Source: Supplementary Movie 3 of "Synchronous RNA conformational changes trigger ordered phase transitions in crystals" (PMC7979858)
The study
The authors grow small crystals of the adenine riboswitch aptamer RNA (riboA), give them the ligand adenine, and follow the crystals with polarized video microscopy, atomic force microscopy and X-ray free electron laser diffraction. No living cells are involved.

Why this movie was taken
It is the light-triggered version of the ligand experiment. Mica-grown crystals on a glass-bottom dish are covered with caged adenine (10 mM pcADE in stabilization buffer) and sealed under a coverslip; a 2-s pulse of 365 nm LED light releases the adenine. Crystals are seen by transmitted light between polarizers, with no dye: brightness depends on birefringence, that is, on crystal order and orientation. Methods give a ×100 objective and 200 ms exposure. The frames show four panels with different crystals; the text does not say how the panels differ. No clock or scale bar is visible in the frames supplied; playback speed and the moment of the UV pulse are not stated.

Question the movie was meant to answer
Do the brightness, colour, shape or position of the crystals change after the caged adenine is released by light, and if so, how and when in each panel?

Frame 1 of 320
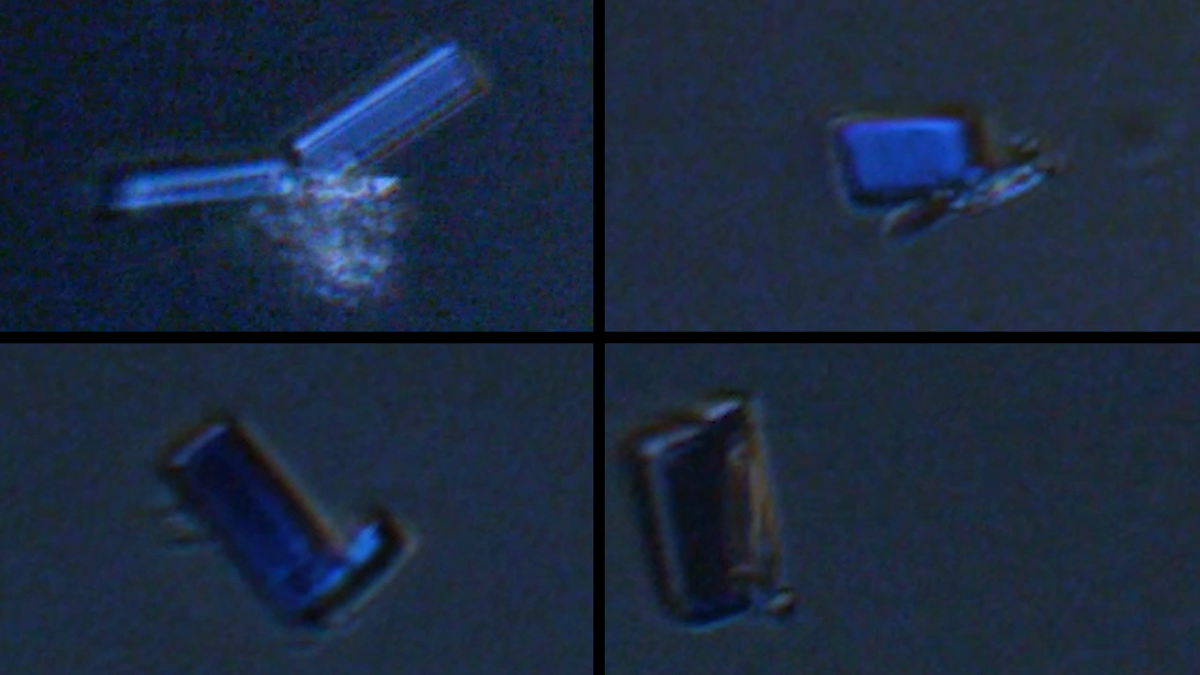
The system is a lattice of adenine riboswitch aptamer RNA. Each molecule folds into three helices around a junction, with two hairpin loops docked together and the ligand pocket at the junction. In the bacterial mRNA, adenine binding orders this junction and stabilizes the neighbouring P1 helix, which helps the gene's expression switch on. Earlier crystal work showed that ligand-free molecules take more than one conformation and that binding can rearrange them enough to change the lattice. Here the cage presumably keeps adenine from fitting the pocket until 365 nm light removes it, so ligand can appear throughout the solvent channels without first having to diffuse in from outside. The experiment probes whether the molecules then switch together, altering crystal order and birefringence.

The RNA now appears well packed and probably ligand-free, although this frame alone cannot show that the pulse has not occurred. The crystals have straight faces and sharp corners: two birefringent rods meet at a cluster of tiny, variously oriented crystals, and a block is evenly bright, as expected of a single ordered domain. The other two large crystals are dimmer, one almost dark inside. Their intact outlines suggest that their axes lie near extinction, or that they differ in thickness, rather than that order is lost.

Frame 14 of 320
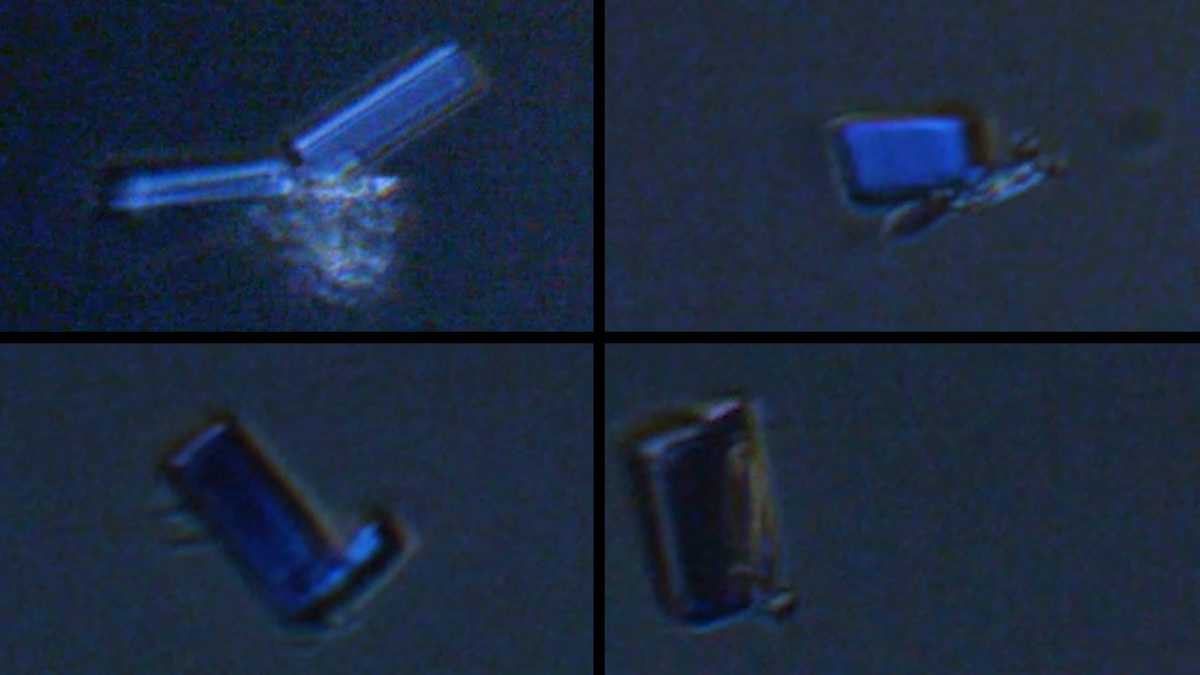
The RNA lattice appears unchanged, although the evidence is thinner than the number of frames suggests. So far the movie holds only two distinct pictures of the rods and three of each other group, most of them repeated for about ten frames. Across those pictures no crystal differs in birefringence or outline: the two rods keep their angle and fine lengthwise striations, the block is evenly bright, and the two dimmer crystals remain dim with sharp faces. A crystal near extinction would make small tilts conspicuous, and none shows.

This gives a short baseline. The packing was intact in each exposure with caged ligand around it, but so few exposures cannot exclude slow drift or decay. Most likely the adenine is still caged and the binding pockets are empty. The pulse may instead have been given already, with individual molecules responding before the lattice does; birefringence reports their collective order and would miss small rearrangements that leave the packing intact.

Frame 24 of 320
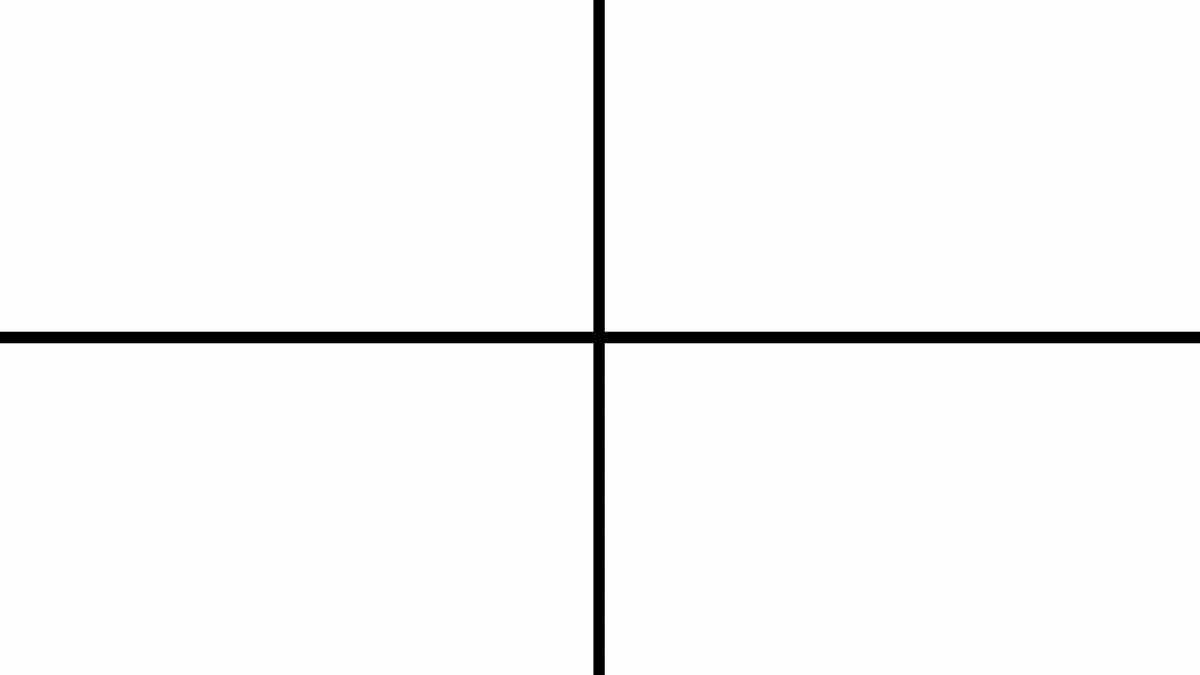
The caged adenine is probably being released now: all four fields saturate together, as expected if the 365 nm pulse floods the camera, although the authors could have inserted a blank frame to mark it. The matching onset suggests that the four recordings were aligned to the pulse. That makes the earlier idea that it had already been given unlikely, and the preceding frames become a pre-release baseline, though one made of only two or three distinct pictures of each group. In those pictures the rods, block and dimmer crystals keep their birefringence and sharp faces, so the lattices were intact with caged ligand around them.

Light should cut the cage from some of the pcADE, freeing adenine around the crystals and in any solvent channels the caged form had entered. In related work with 10 mM pcADE, only 9% was released by a 1-s and 25% by a 5-s flash through a microscope [PMC9424638], so release here is probably partial. Adenine pairs with a uridine in the junction and becomes enclosed by the RNA. Whether binding or lattice rearrangement has begun cannot be seen through the flash; the saturated field says nothing about crystal order.

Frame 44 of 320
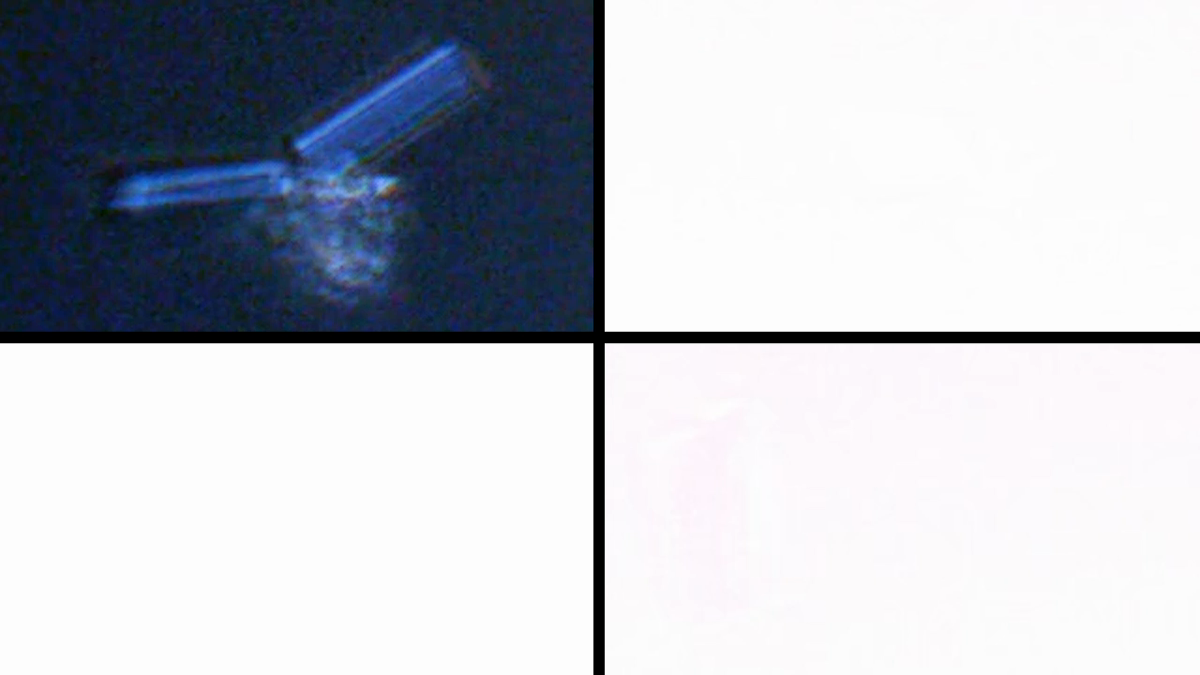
The two-rod RNA crystals come out of the flash still ordered, so a 365 nm exposure did not at once destroy their packing. The rods are birefringent, straight-faced and lengthwise striated, meeting at the same angle beside the cluster of tiny crystals. If adenine has been released, any binding so far has not produced an obvious collective change. That fits earlier diffraction work on this RNA, where ligand-bound intermediates built up inside a lattice that had not yet converted [PMC8256710]. Molecules here may already be filling their pockets and straining their packing contacts, but birefringence cannot show this. Too little uncaging, or slow entry of adenine, would look the same.

The other three crystal groups are still hidden. Faint crystal-like traces appear in two of the overexposed fields from about frame 35, which favours real illumination over inserted blanks, at least there. In those fields the whole flash consists of only two distinct pictures, each held for about ten frames. The number of saturated frames therefore cannot be read as the pulse length, nor a one-picture difference between fields as a different light dose.

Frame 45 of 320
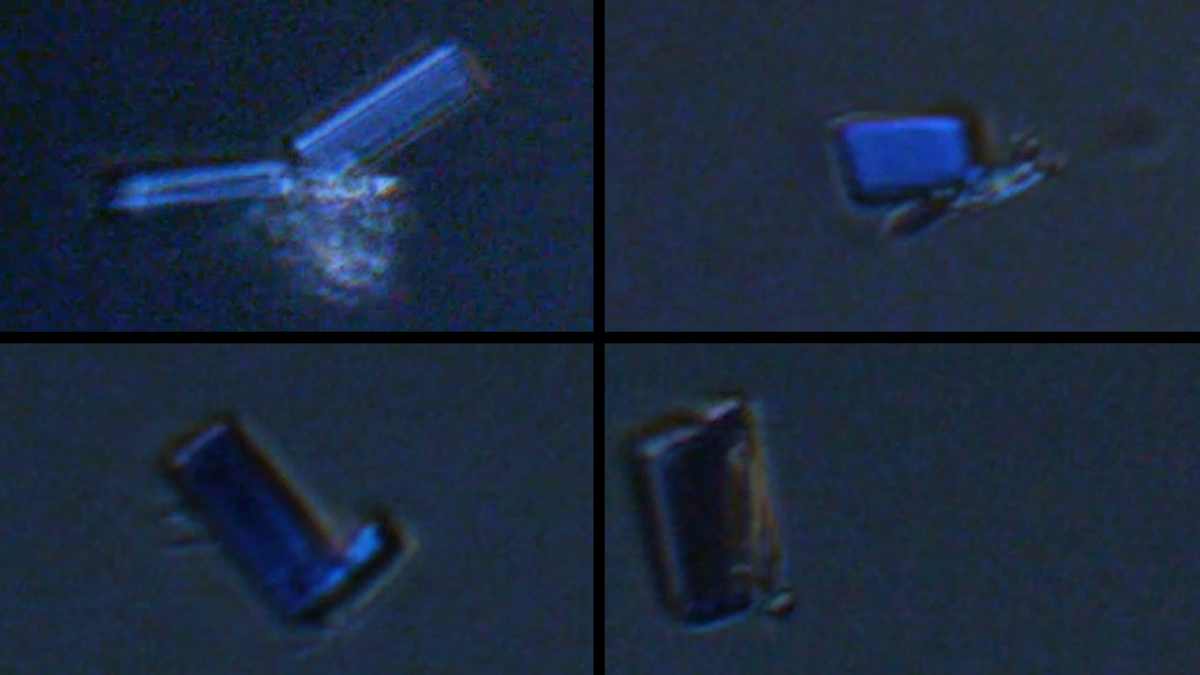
All four groups of RNA crystals have now come through the flash with their packing intact, so neither the light nor the first moments of any adenine release has visibly disordered a lattice. The block is still evenly birefringent, and the two dimmer crystals keep sharp faces and low interior brightness, much as before the flash. The rods' picture is the one already shown, so it adds no new evidence.

This argues against immediate light damage or heating as a dominant effect. If adenine is free, some molecules are probably already binding it: in solution this aptamer would fill within a fraction of a second at millimolar ligand, although fits to crystals flashed for 5 s in related work gave only about 0.45 mM [PMC9424638]. Switching the lattice is a separate step, because many neighbours must shift their contacts together, so a lag would be expected even with pockets filled. Poor uncaging remains possible.

The last three fields clear together, one frame after the rods' field. With early pictures held for many frames, that offset says little about light dose.

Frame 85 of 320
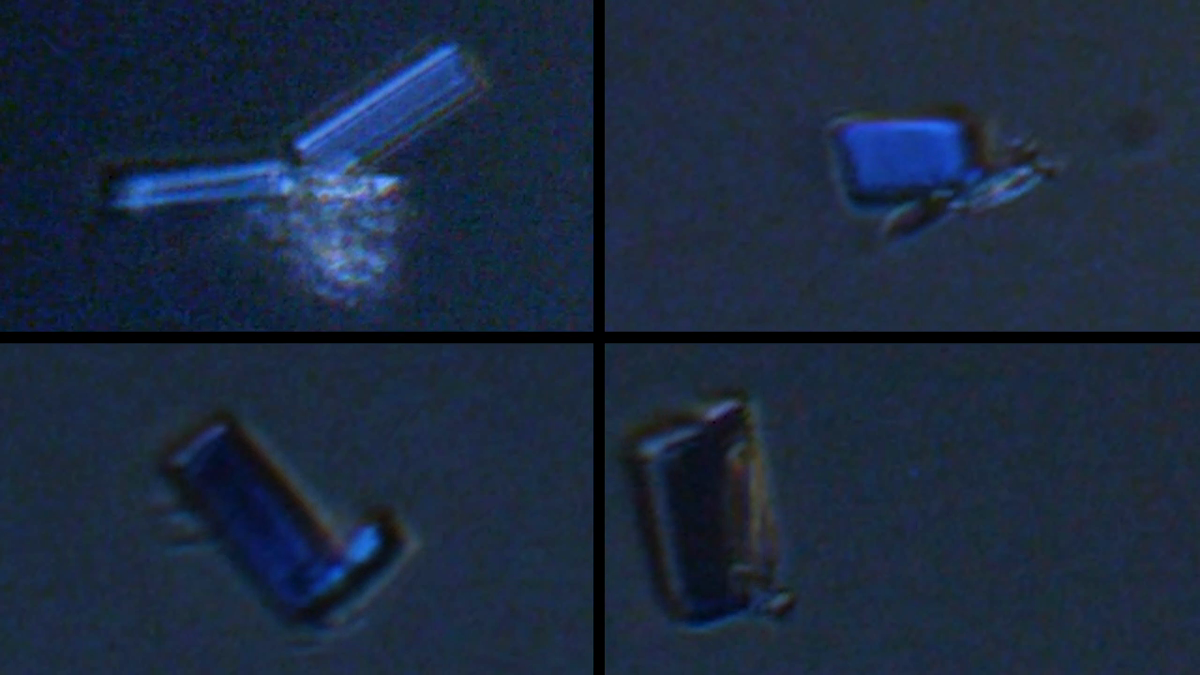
The RNA lattices are still essentially in their starting packing. The rods keep their angle and striations, the two dimmer crystals keep their sharp faces, and the block remains evenly birefringent. The block alone makes a small step at about frame 80, when its body and the small crystals attached to it shift by roughly a hundredth of its length and do not return, while the surrounding field stays put. That may be the first yielding of its lattice, or just a slip on the glass.

The wait cannot be scaled from the flash. One picture was held until frame 53, and only since frame 54 has every frame been new. If each new frame is a separate 200-ms exposure, at least 6 s have passed. Small molecules should cross solvent channels in crystals this small well within that time, so any released adenine has probably reached many pockets. The slow step then lies after binding, as junctions and P1 helices adjust while lattice contacts hold. Earlier diffraction work found a ligand-bound intermediate after about 10 s of mixing [PMC6817744], consistent with this lag. Insufficient uncaging still cannot be excluded.

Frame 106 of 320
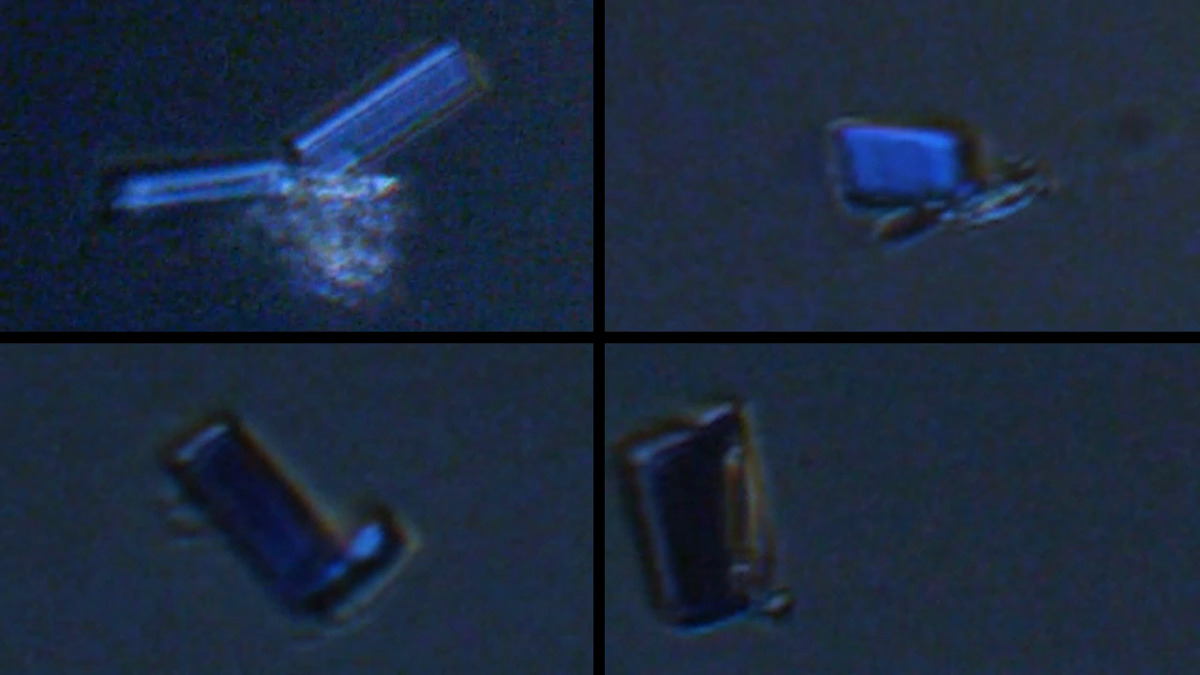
The RNA lattices in three of the four fields are probably starting to convert, their molecules shifting packing together and straining whole crystals. The block's level face begins to slope from about frame 95, while the adjoining side face barely turns and the crystal loses several percent of its length. This suggests shear more than rigid rotation, though an out-of-plane tilt could contribute. Its interior brightens slightly, and a paler band runs inside the slanting face and far end, so it is not dissolving.

The longer dim crystal narrows by nearly a tenth and loses some interior brightness. From about frame 96 the darkest crystal moves its long outer face outward, darkens inside, and shows the strip along its flank more distinctly. The rods hold their shape, though the slanted rod is slightly dimmer near the joined end.

Earlier diffraction work found that adenine binding drives this RNA into a different unit cell, so neighbours must move cooperatively. A lag followed by gradual deformation in separate fields fits that and makes failed uncaging less likely. Differences in thickness, orientation, attachment or light dose could explain the uneven timing.

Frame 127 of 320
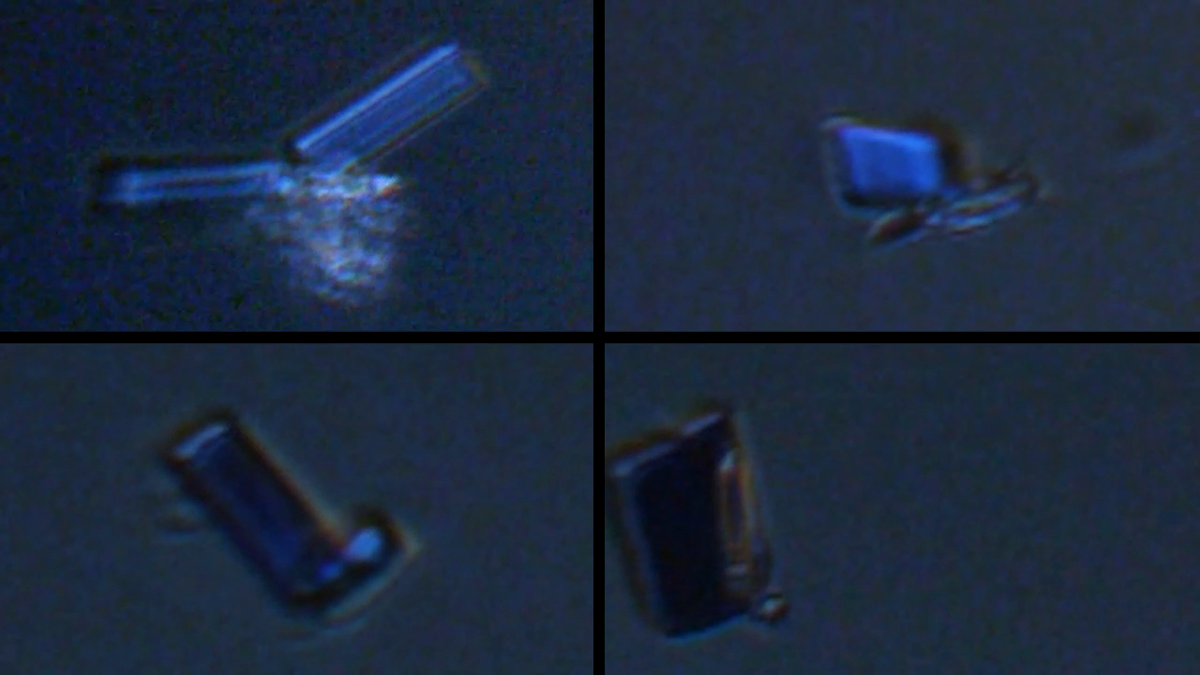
The RNA lattice now appears to be converting in all four fields, with molecules changing their spacing as well as sliding past one another. The block keeps shearing and is now about a fifth shorter than at the start, drawing the attached small crystals inward, while its birefringence rises by about 15% to a peak near frame 124. The darkest crystal's outer face moves further out and its end face slopes more steeply, as its interior loses about a third of its starting brightness. The longer dim crystal stays a little narrower, with little change in brightness.

The level rod joins late, from about frame 118: it extends outward, swings about its joined end and dims. The slanted rod holds position but has lost about a fifth of its birefringence near that same joint, so the two touching rods begin close together. The tiny crystals stay put, which excludes stage drift.

Shortening in one crystal and extension in another fit a unit cell that shrinks along some axes and grows along others, seen from different directions, though tilting could mimic part of this. Probably ligand-bound molecules have strained their contacts until neighbours yield together, making the staggered starts a matter of local nucleation or attachment.

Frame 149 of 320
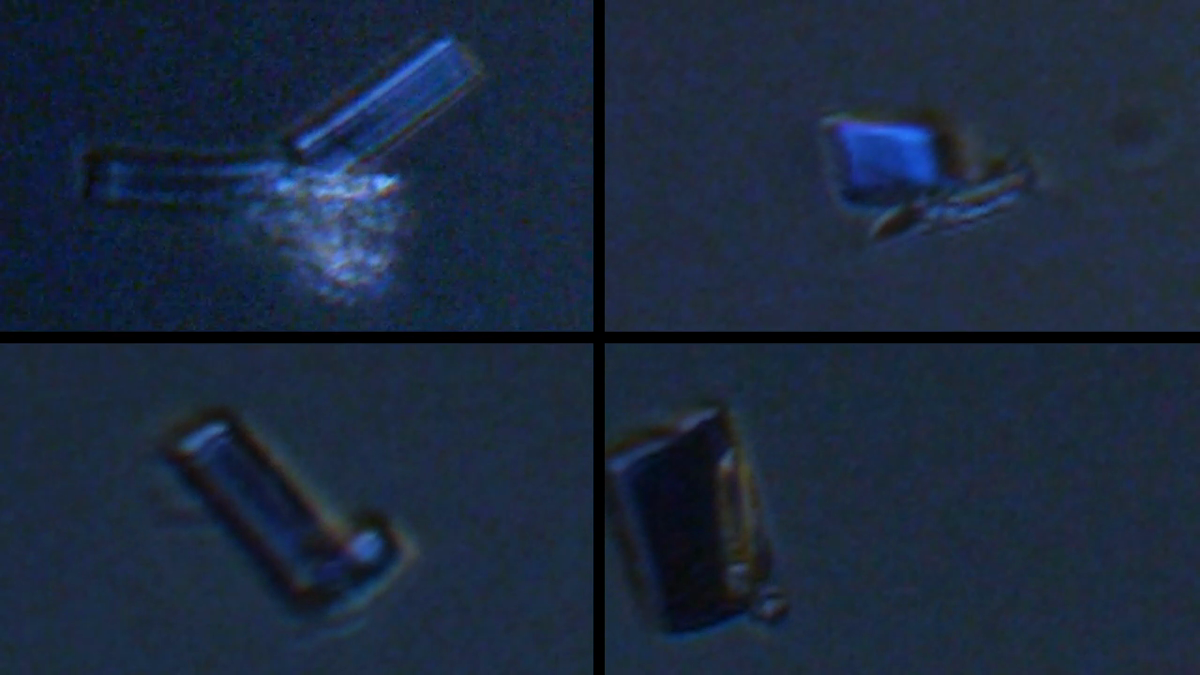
The rods' RNA lattices are changing quickly and together near their joint. The level rod loses most of its interior birefringence by about frame 138, while it lengthens by roughly a tenth, broadens and swings about 6° to level. It then holds, with only its edges faintly birefringent. Dissolution is unlikely, since the end face and outline survive. Because the dimming keeps step with the swing, the rod may simply be turning through extinction, though a new lattice with different optical axes would look the same.

The slanted rod loses about half its birefringence near the joint by frames 136–140, about ten frames after its neighbour, and the dark zone is now creeping outward. Strain passing across the joint could be the trigger, but independent local conversion would also fit.

The darkest crystal reverses: its outer face reaches its furthest point near frame 138, then starts back. An overshoot of this kind would fit an intermediate lattice, known for this RNA from diffraction [PMC8256710], although a tilt is possible. The longer dim crystal is beginning to brighten, from about frame 145. The block's shear and shortening slow, and its extra brightness fades.

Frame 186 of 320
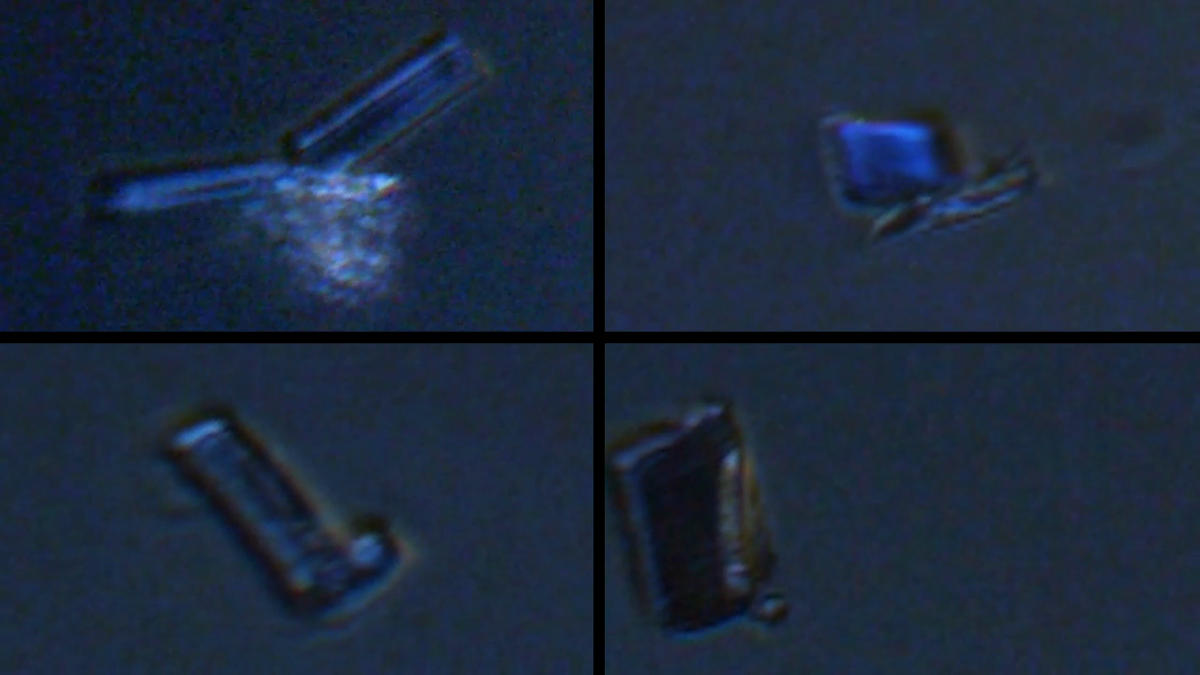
The level rod's RNA is still ordered, because its birefringence returns. From about frame 167 it brightens, slightly earlier at the free end than toward the joint, while the rod swings back from level, passes its original tilt to about 9°, and gives up much of its extra length. Brightness and angle fell together and now rise together, so rotation through extinction probably explains much of the dark spell; passage through an intermediate lattice could contribute.

The longer dim crystal brightens nearly threefold to about frame 167 and loses about a fifth of its apparent width, with a second dark strip opening along one long face. It then widens again and turns dimmer and patchy. Such a paired change suggests that the crystal rolls on its long axis and settles back, perhaps as its lattice passes through an intermediate shape; repacking and tilt cannot be separated here.

In the slanted rod the loss of birefringence advances from the joint past the middle, with a second dark patch near the far tip, as if conversion spreads as a front. The rod's angle changes by no more than a few degrees. The darkest crystal's outer face settles partway back. The block keeps roughly its shape but dims by about a fifth.

